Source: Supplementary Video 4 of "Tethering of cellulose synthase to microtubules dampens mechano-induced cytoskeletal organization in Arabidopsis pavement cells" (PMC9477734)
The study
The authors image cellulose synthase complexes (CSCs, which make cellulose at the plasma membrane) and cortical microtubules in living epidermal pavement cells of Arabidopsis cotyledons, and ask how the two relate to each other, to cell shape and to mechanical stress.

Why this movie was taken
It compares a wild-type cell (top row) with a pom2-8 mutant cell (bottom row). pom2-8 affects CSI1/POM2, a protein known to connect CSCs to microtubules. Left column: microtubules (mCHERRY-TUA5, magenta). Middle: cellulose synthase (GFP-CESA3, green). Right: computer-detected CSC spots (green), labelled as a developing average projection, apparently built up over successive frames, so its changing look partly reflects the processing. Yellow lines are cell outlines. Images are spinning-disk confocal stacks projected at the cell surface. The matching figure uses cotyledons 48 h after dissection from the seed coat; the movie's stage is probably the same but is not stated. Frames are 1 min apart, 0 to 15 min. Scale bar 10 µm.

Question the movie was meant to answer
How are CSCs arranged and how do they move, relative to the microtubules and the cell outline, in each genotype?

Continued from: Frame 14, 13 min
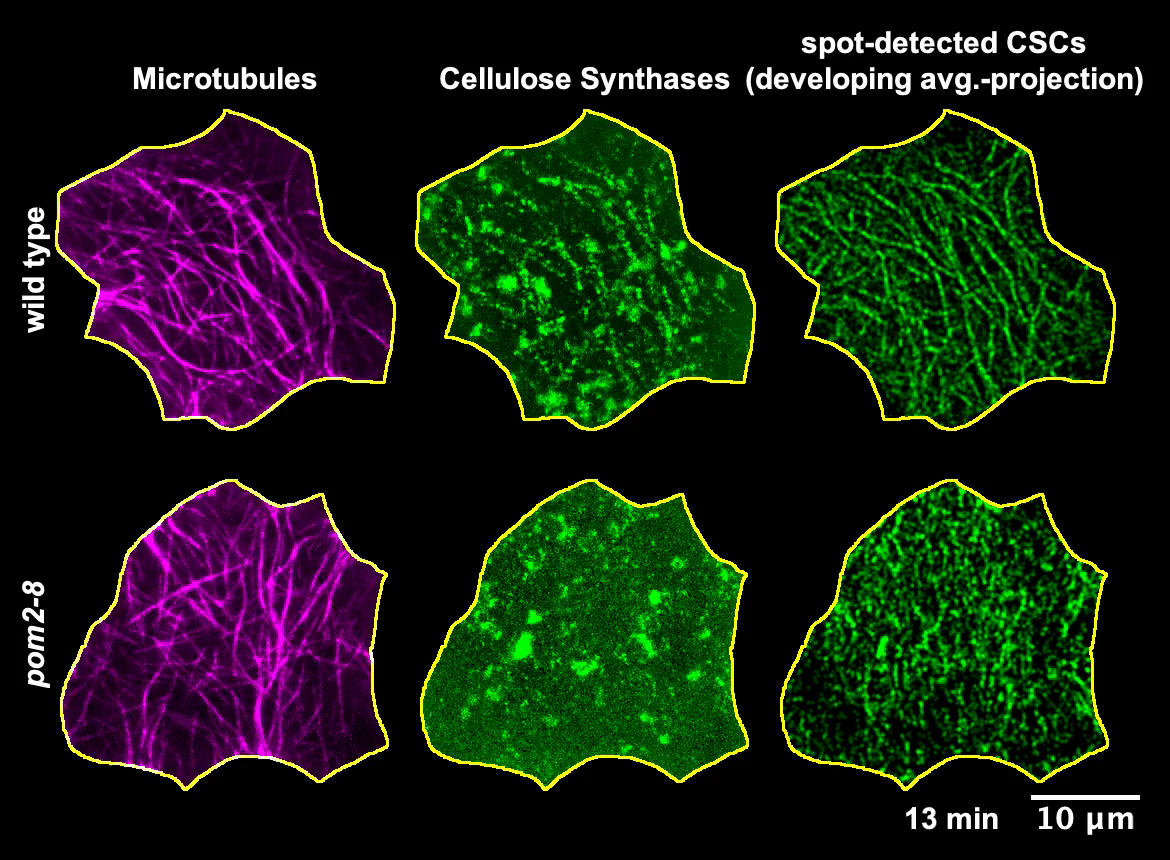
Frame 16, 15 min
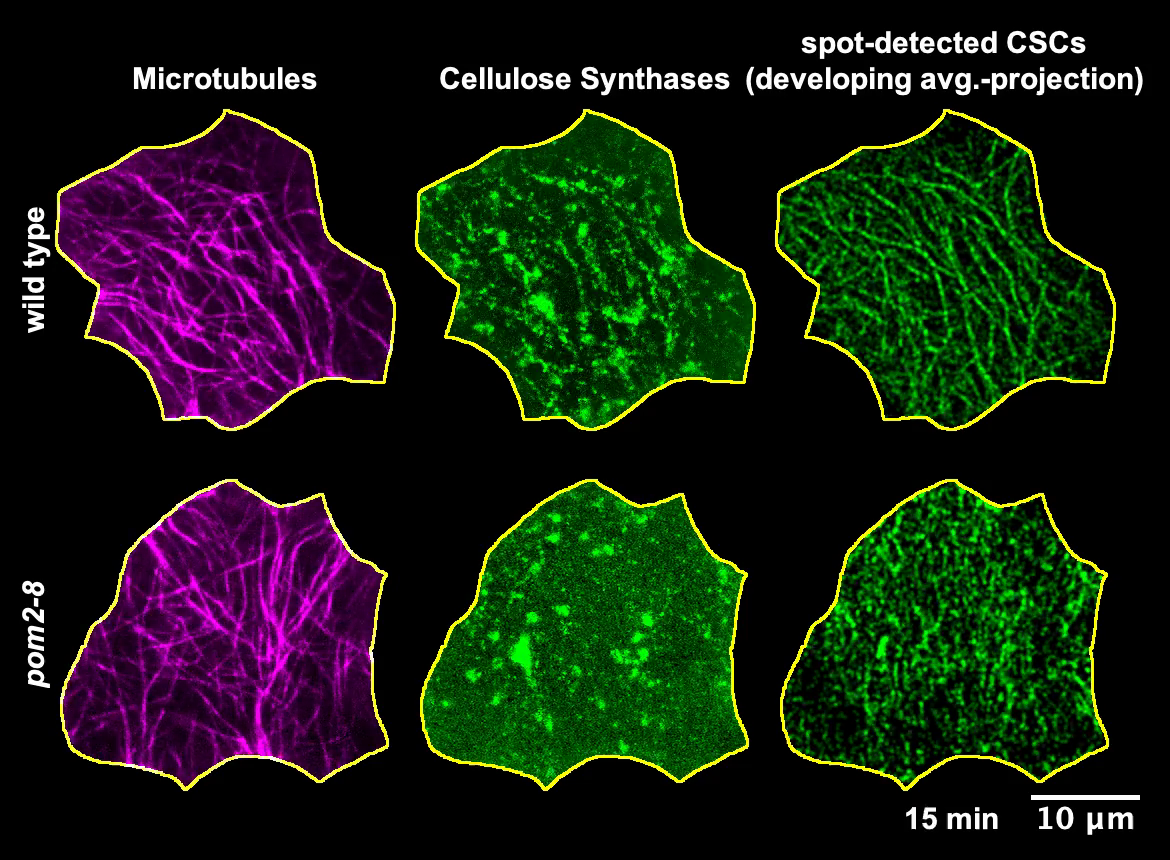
Wild-type CSCs appear to be lining up on the recently formed microtubule arc. The far end of the arc comes apart, but its near and middle parts stay bright for these two minutes, and live GFP-CESA3 becomes enriched along the middle part, up to about twice the signal beside it. A beaded row following a young bundle within a few minutes is what guided delivery or capture of CSCs would produce, though passing CESA compartments could add to the signal. Elsewhere some central bundles break into shorter, kinked ones, while long bundles persist on the flank. Live GFP-CESA3 keeps beaded rows through the centre along the prevailing direction. CSC order therefore seems both to outlast brief microtubule changes and to respond to bundles that endure.

In pom2-8, the oblique bundle breaks up while the main-axis bundle opens into a fan of near-parallel strands, yet CSCs form no matching rows. Over 15 minutes mutant CSCs move along a rough common heading at about 0.16 µm per minute, against 0.23 in the wild type, but not in shared narrow lanes, consistent with CSI1/POM2 normally coupling them to microtubules. One cell per genotype cannot establish how general this is.

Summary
CSCs build the outer wall of these pavement cells by extruding cellulose, a process known to propel them through the plasma membrane. Microtubules beneath guide them, with CSI1/POM2 as a linker.

In the wild type, GFP-CESA3 shows beaded rows along one flank at 0 min. Detected CSCs join into lines by 3 min and long, narrow tracks by 7 min; live rows through the centre at 11 and 15 min confirm that this order is not only accumulation. The accumulated tracks lie on the time-averaged microtubules (correlation 0.58, about 0 when shifted). Microtubules turn over steadily, and CSC rows follow with a delay of minutes. A microtubule arc completed at 13 min appears to gain a CSC row by 14 to 15 min.

The pom2-8 cell keeps an array that turns over no faster, with a persistent main-axis bundle that fans out by 15 min. Its CSCs move more slowly, stay scattered in the live signal and accumulate as short dashes roughly along that axis. Their overlap with microtubules is weak (0.18), which fits impaired coupling to microtubules that are still present. CESA compartments, probably Golgi, reshuffle in both cells.

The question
Largely answered for these two cells. Arrangement: wild-type CSCs occupy long, curved, partly crossing tracks on and parallel to the microtubules (local directions typically differ by about 10°), whereas pom2-8 CSCs form short dashes, about 20° from the microtubules and mostly off them. Movement: the average cannot show it, but live GFP-CESA3 spots move both ways along the local axis, at about 0.23 µm per minute in the wild type and 0.16 in pom2-8, close to the 70% reported for csi1 nulls (PMC3952479). Relative to the outline, wild-type tracks sweep past the indentation beside the ordered flank and look less regular in the side lobe; pom2-8 dashes show no obvious relation to lobes. One cell per genotype, and weaker mutant contrast, prevent a general conclusion about shape or stress.

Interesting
1. Wild-type CSC rows resemble past microtubules more than future ones: rows match the array of five minutes earlier as well as the current one (0.30 each), but the array five minutes later only half as well (0.14). CSCs probably inherit their course from microtubules and keep it for minutes; over the whole movie their rows change about as much as the array does. The delay is fairly certain in this cell; whether cellulose holds the course is open. Remove microtubules with oryzalin during imaging and time the loss of rows.

2. CSCs in pom2-8 keep a real common heading: their dashes are far better aligned than the same spots randomly displaced. Older cellulose, residual linker activity or CSI3 could supply it. The heading is fairly certain; the cause is not. Image csi1 csi3 double mutants with and without oryzalin.

3. The most prominent CESA body in pom2-8 stays within about 1 µm for 15 minutes, changing shape while smaller ones move. It could be a tethered Golgi cluster or a stalled CESA store. Its position is certain, but a link to the mutation is speculative. Co-image Golgi and actin markers, disrupt actin, and count such bodies across many cells of both genotypes.

